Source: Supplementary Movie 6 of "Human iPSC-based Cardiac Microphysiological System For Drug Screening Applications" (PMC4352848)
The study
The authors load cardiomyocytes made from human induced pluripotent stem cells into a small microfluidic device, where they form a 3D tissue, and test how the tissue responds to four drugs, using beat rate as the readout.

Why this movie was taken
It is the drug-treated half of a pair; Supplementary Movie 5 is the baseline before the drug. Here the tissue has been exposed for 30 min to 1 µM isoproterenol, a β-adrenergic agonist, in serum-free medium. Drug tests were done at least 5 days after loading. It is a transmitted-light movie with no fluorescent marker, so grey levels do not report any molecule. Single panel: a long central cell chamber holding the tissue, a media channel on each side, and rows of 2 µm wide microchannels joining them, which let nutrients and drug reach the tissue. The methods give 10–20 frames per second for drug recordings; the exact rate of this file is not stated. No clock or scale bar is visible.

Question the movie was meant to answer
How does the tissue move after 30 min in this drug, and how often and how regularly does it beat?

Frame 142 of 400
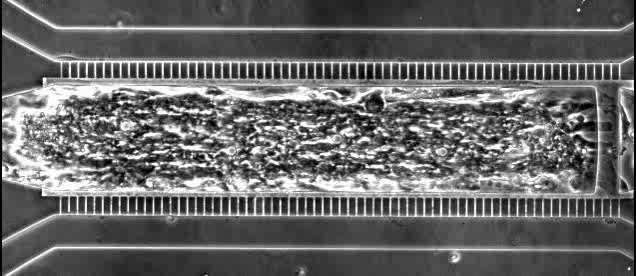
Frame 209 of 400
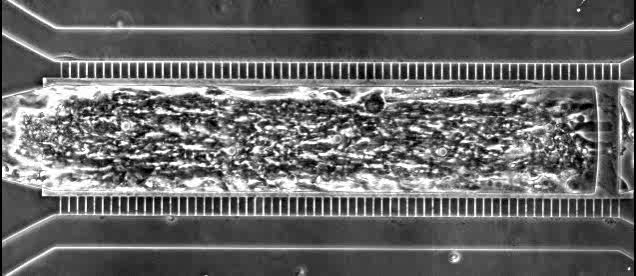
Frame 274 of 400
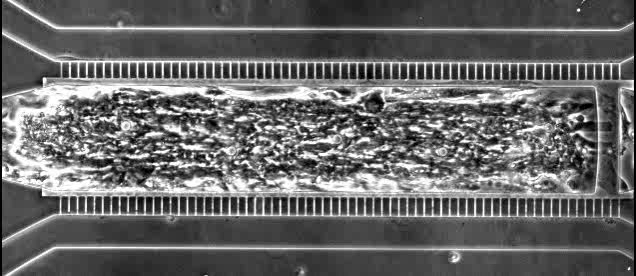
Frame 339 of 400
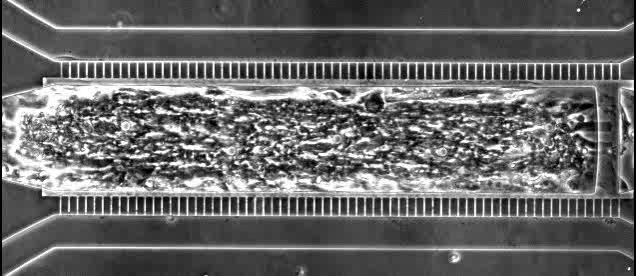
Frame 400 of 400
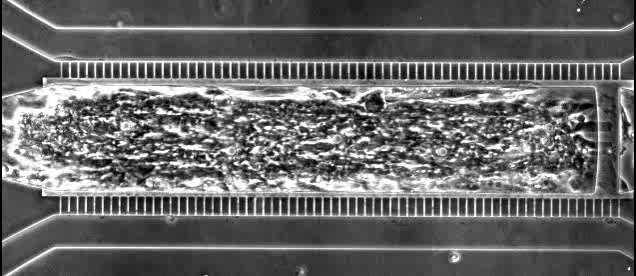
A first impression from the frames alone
A rounded lobe inflates outside the tapered end in one saturating event while the tissue beside it keeps its border and rhythm. In the frames, a narrow dark notch widens from about frame 225-250, becomes a smooth rounded lobe by frames 274-331, takes over space held by bright streaks, then nearly stops growing and does not retract by frame 400. The adjacent tissue border and small round cell keep their resting positions. The background does not mention such an event. The main growth takes roughly 100 frames, about 5-10 s at the stated 10-20 frames per second and somewhat longer if the true rate is lower. Cell protrusion by crawling is generally much slower, whereas blebs commonly expand within seconds to tens of seconds, so a pressure-driven process is the better guess: a bleb or swelling of a loosely attached or injured cell, or fluid entering a gap. A link to isoproterenol, serum-free medium or mechanical wear is speculation.

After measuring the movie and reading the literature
A small pocket opens beside beating heart tissue
Beside one beating strip of lab-grown human heart cells, a thin slit widened once into a rounded, roughly cell-sized pocket and stayed open to the end of the movie, but the movie cannot tell whether a cell bulged into the space or a neighbouring cell slid out of it.

The cause of this event could not be tested: the movie has no membrane, viability or fluid label, and part of what moves lies outside the image. What is seen is one event in the one isoproterenol movie, and no equivalent lobe in the four other movies measured.

At the tapered end, between the tissue's bright border and the slanted wall, a narrow slit stays unchanged for about 50 beats. From about frame 240 it widens into a smooth rounded pocket. On resting-phase frames the dark area rises from about 32 to 118 pixels. The front moves almost linearly for some 55 frames, then slows. It does not reverse, but is still creeping at the last frame, so "saturating" is only partly right. The device does not drift, no frames repeat, and tissue border, wall and the cell below stay within 0.1 pixel; one adjacent feature creeps 0.2 pixel and focus drifts slightly, without a step at onset. The tissue's border beats as before. Using the bar of Fig. 2a, the pocket is about 20 by 14 micrometres, about one cell (inferred).

"Inflation" is an inference. Only one wall moves much: the bright streak and dark spot to the left slide at least 4.4 pixels out of view, while the right side and bottom stay. In the baseline movie the same corner is already an open grey pocket. I slightly favour a loose neighbour sliding away and re-opening a pocket (about 45%). Three results weaken this. The uncompressed ridge between streak and pocket may be an optical halo. The widening starts at the tip and spreads, which a rigid slide would not do. And the final outline is smooth, round and continuous with the corner cell. A bleb or swollen lobe therefore stays close behind (about 38%), with a time scale matching published blebs of 10-20 s, if the movie ran near 10 frames per second. Once open, the patch moves more with each beat (0.75 to 1.6 pixels), which fits either.

The site is not alone in changing. A second pocket at the opposite corner grows gradually, and a drug-free movie has a local change with a delayed onset, though no lobe. Nothing links the event to the drug.

The paper reports beat rate; its text, four figures and supplement text do not mention the event, and Fig. 2a appears cropped just inside it. Blebs and local rearrangement are known kinds of behaviour. The observation is sound, single and ambiguous: low priority.

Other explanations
(1) Bleb or swollen lobe of the grey corner cell pushing the streak aside: about 38%. FOR: smooth rounded outline continuous with the corner body; decelerating growth; time scale like published blebs, about 10-20 s; no retraction fits a stabilised or injured-cell bleb. AGAINST: growth almost only leftward (stiff tissue on two sides could cause that); change starts at the slit tip, not at the corner body; corner body level little changed; large for a single bleb.
(2) Fluid moved into a gap by beating: about 10%. FOR: beat motion at the site rises from 0.75 to 1.6 px. AGAINST: about 51 beats pass first without change, and the border beat does not change at onset.
(3) Drift, focus, codec or spliced frames: <3%; a slow focus change is present but has no step at onset.
(4) Bubble or floating particle passing: <3%; the site stays tied to the beat. A sliding neighbour, though, comes close to the first reader's own refutation criterion.
(5) Isoproterenol as cause: not testable with 1 treated movie; not claimed.

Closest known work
Nearest, opened in passages: PMC5709380: blebs reach a steady size in about 10-20 s by progressive membrane-cortex detachment. Same: time scale and slowing. Different: single cells with a visible membrane, no beating tissue. PMC6414319: human embryonic stem cell blebs in phase contrast, apoptotic ones retract slowly; freshly dissociated cells. PMC3989058: review, bleb stabilisation can prevent retraction. PMC13083957: calcium/CaMKII-linked bleb expansion in DLD1 cells. Searches for blebs or gap opening in cardiac microtissues returned no matching abstract; not exhaustive. Left as new: only one unlabelled instance at the end of a cardiac microtissue on a chip; no new mechanism.

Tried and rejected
Codec: background steps about every 12 frames, the site changes smoothly across them. Drift, duplicates, focus steps. Equivalent event elsewhere: detector sites in s7 and s3 viewed, no lobe. Area at grey <130 before frame 250: flickers 0-19 px. Per-frame lobe left edge before about frame 240: jumps between two bright edges (a check plot). Spot beat amplitude from edge crossings (0.75 to 2.2 px): contracted frames drop out; replaced by patch registration. Exponential fit to the front: near-linear, tau 100 frames, uninformative. First displacement script failed; rerun as a check.

